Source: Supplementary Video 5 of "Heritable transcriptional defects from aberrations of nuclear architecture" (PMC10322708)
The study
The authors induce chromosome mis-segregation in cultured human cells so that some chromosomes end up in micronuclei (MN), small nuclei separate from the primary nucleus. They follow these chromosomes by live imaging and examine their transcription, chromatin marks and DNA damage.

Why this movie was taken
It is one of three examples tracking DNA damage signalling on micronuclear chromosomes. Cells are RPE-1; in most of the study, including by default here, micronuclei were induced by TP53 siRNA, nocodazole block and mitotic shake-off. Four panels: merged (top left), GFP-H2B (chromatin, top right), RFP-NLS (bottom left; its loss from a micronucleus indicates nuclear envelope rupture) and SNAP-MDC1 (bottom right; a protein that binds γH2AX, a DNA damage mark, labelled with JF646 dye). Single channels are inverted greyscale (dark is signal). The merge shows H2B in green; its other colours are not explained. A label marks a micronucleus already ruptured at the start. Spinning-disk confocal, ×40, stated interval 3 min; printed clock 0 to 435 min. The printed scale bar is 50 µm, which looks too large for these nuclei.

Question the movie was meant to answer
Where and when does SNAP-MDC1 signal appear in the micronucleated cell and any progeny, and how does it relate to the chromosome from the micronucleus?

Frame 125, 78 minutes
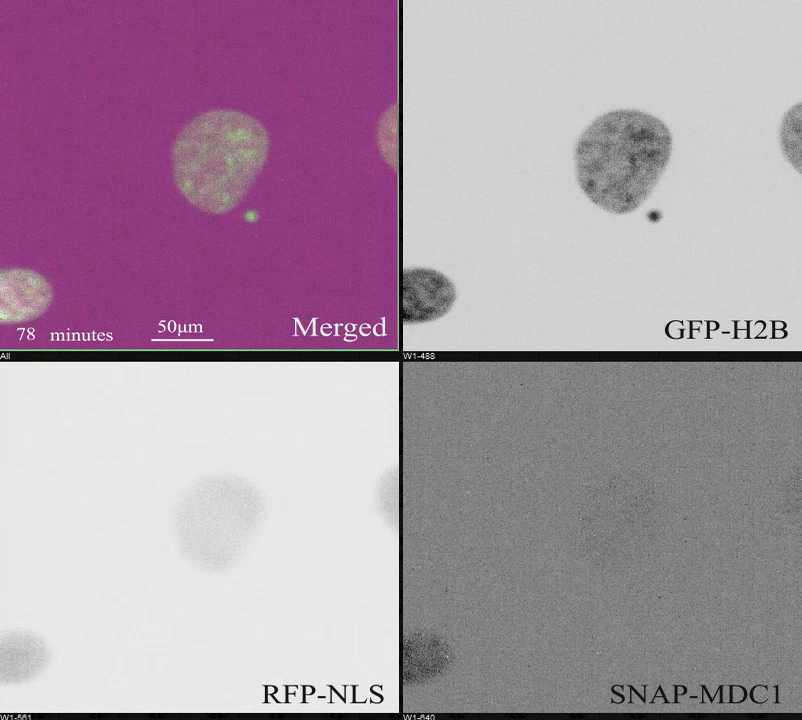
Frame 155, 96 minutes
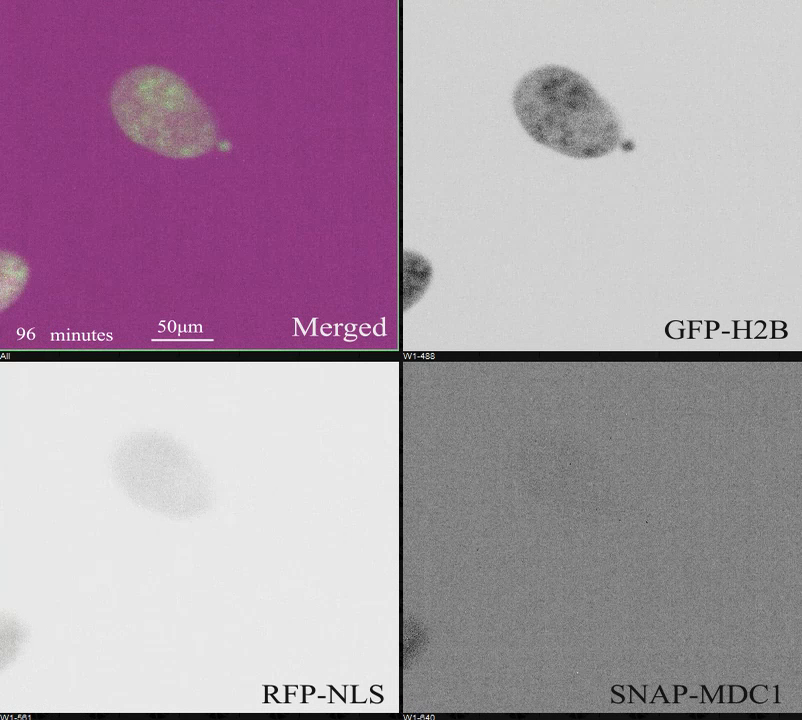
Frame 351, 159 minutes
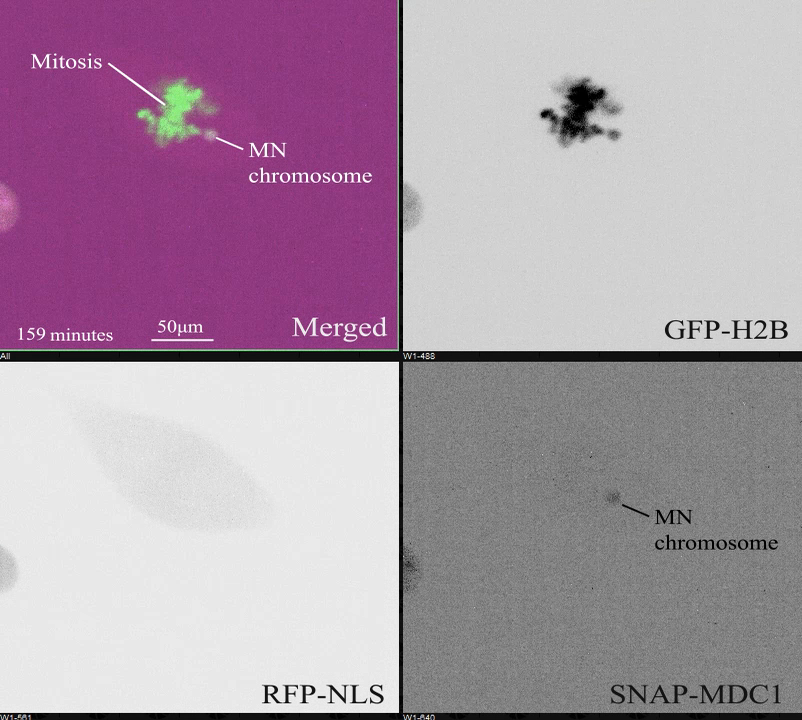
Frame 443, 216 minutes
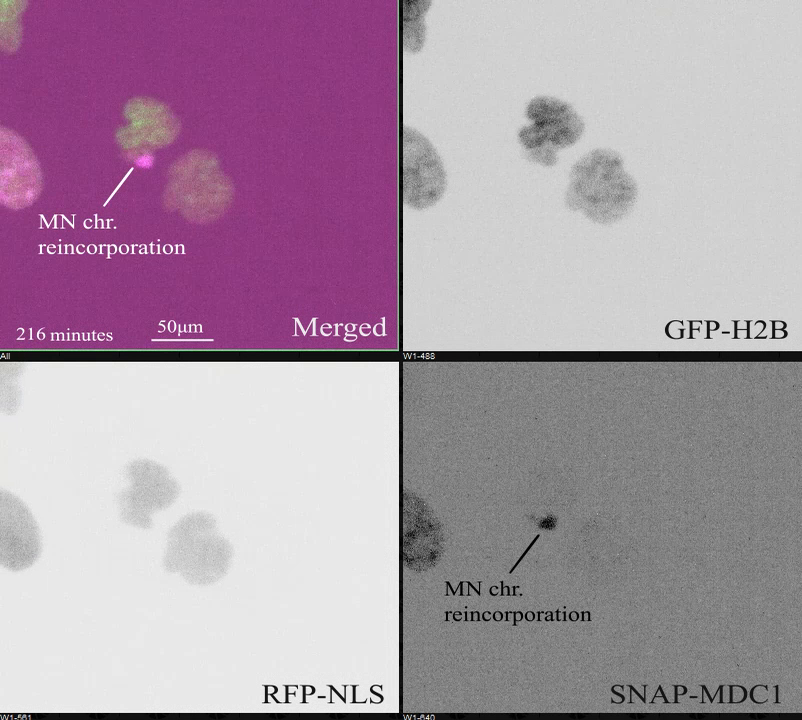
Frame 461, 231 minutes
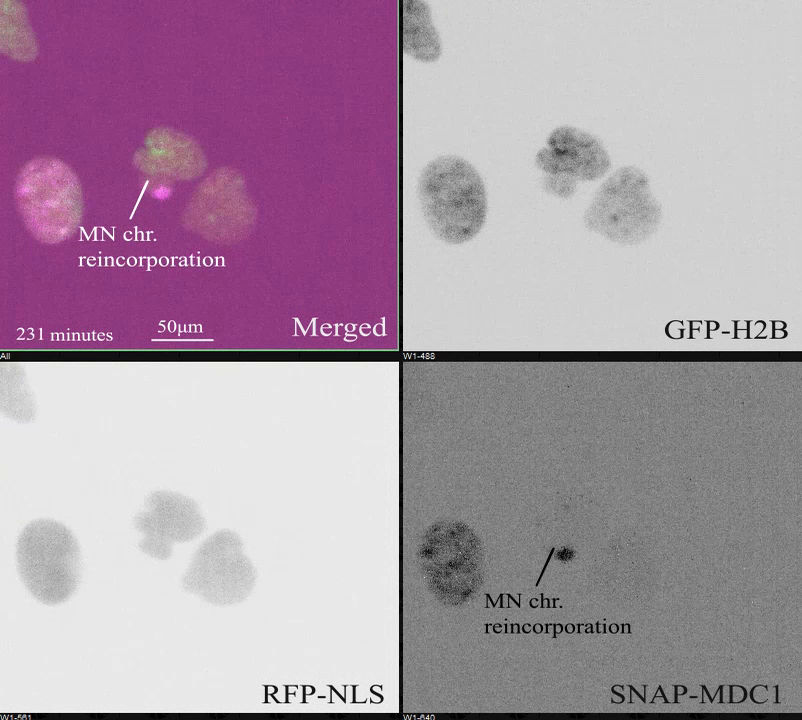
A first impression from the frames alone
MDC1 appears on the ruptured micronuclear chromosome only when the primary nucleus releases its contents. Seen: no MDC1 focus is detectable during about 2.5 h of interphase although RFP-NLS is absent from the micronucleus. A focus is present at 156 min, when RFP-NLS has spread through the cell. Established: MDC1 is mainly nuclear and binds γH2AX. Inference: the intact primary nucleus may sequester MDC1, so an MDC1-negative ruptured micronucleus would be a hidden damage state revealed by mitosis. Damage newly made at mitotic entry predicts the same timing.

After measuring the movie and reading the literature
Damage marker reaches micronucleus chromosome only at mitosis
In the three cells filmed, a damage-binding protein formed no visible spot on a broken-open micronucleus until the main nucleus opened at cell division, then marked its chromosome within minutes; the paper already reports this and suggests the same cause.

What cannot be tested comes first. These movies carry no gammaH2AX signal and no MDC1 mutant, so whether damage was already in the micronucleus, and whether sequestration is the cause, are inferences.

What is seen: in 3 of 3 cells (two measured, Video 4 by eye) a ruptured micronucleus shows no MDC1 focus in interphase and a focus in mitosis. In Video 5, 0 of 47 interphase points exceeded three background SDs; the value then rose from 2.2 at 153 min to 20.7 at 156 min while a neighbour stayed constant. Interphase MDC1 is not strictly zero. The excess over local background is 0.35 +/- 0.16 in Video 5 and 1.34 +/- 0.19 for the larger micronucleus in Video 6, where the nucleus reads about 7.5. That may be haze or a small true pool, and it speaks against complete exclusion.

The order of release fits access as the limit. In 2 of 2 measured cells RFP-NLS began leaving the nucleus one frame before the focus, while MDC1 was still nuclear; the focus came as MDC1 left. Extended Data Fig. 9c appears to show the same. This is one 3-min frame per cell.

Access is not enough. In Video 6, 1 of 2 ruptured micronuclei in the same cell reached 29-31; the other stayed near its surroundings. The unlabelled one was smaller and its H2B faded from 65 to 17, so a weak focus could be missed, although scaling by H2B would still predict about 8 at 165 min. The labelled chromosome presumably carried more damage marks. Whether these were 'hidden' beforehand is open: PMC7347108 reports about a tenfold rise in damage on micronuclear chromosomes after mitotic entry, mainly from intact micronuclei, and the source paper found MN bodies from micronuclei intact until breakdown in 7 of 28 cases. Strong signal within the first two frames favours existing sites; the brighter, though upwardly biased, anaphase values leave room for more damage in mitosis.

The finding is ordinary. The source paper states it, proposes sequestration with the word 'presumably', and cites these videos. Fig. 3 concerns MN bodies after division and does not test interphase micronuclei. CIP2A, which is cytoplasmic and enters ruptured micronuclei in interphase, is an informative contrast (PMC10307639). What is left is a one-frame lag in two cells and an untested 'presumably'; the first reader's proposed gammaH2AX stain and NLS-deleted MDC1 would be the right tests.

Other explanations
1. Damage newly made at mitotic entry: sole cause about 22%, contributing about 50%. PMC7347108 found about a 10-fold rise on MN chromosomes after entry, mainly from intact MN. For: the higher anaphase values (biased). Against as sole cause: strong signal in the first one or two frames after MDC1 release in 2 of 2 measured cells. Not excluded.
2. Binding sites or kinase activity absent from the MN until nuclear and cytoplasmic contents mix: about 10%; not separable here.
3. Detection limit, focus or scaling explains the step: about 3%. Neighbour constant and H2B present.

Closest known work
Nearest: PMC10322708 (source; passages, two figures and legends opened): same observation, same explanation. Left over: the one-frame lag behind NLS release and the grey-level figures. The unequal fate of two MN is partly in the Video 6 legend.
PMC10307639 (passages opened): cytoplasmic CIP2A enters ruptured MN in interphase and meets TOPBP1 on lesions, independently of gammaH2AX/MDC1. Same compartment logic, opposite timing. 
PMC7347108 (passages opened): mitotic burst of damage on MN chromosomes; supports rival 1; no MDC1 passage found. 
PMC10937182 (review passages opened): MDC1-TOPBP1-CIP2A tethering. 
PMC3472763 (review passages opened): poor damage response in MN, but one study tabulated as finding MDC1 in radiation-induced MN, which goes against a general absence.

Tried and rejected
First automatic track lost the MN after 78 min. A hand-anchored track fell off the MN in several frames and gave 3 of 48 interphase points above 3 SD; replaced by a check (0 of 47). Some of its anaphase values are quoted only as biased. The prophase PN rise is imaging. An automatic focus search in Video 6 failed and was redone. In Video 6 at 78-90 min the smaller MN read RFP 35-49; I attribute this to the neighbouring nucleus it passes over, not checked separately. MDC1 discs there occasionally reached 4.6-4.9 (1 of 48 and 1 of 54 above 3 SD), not sustained.

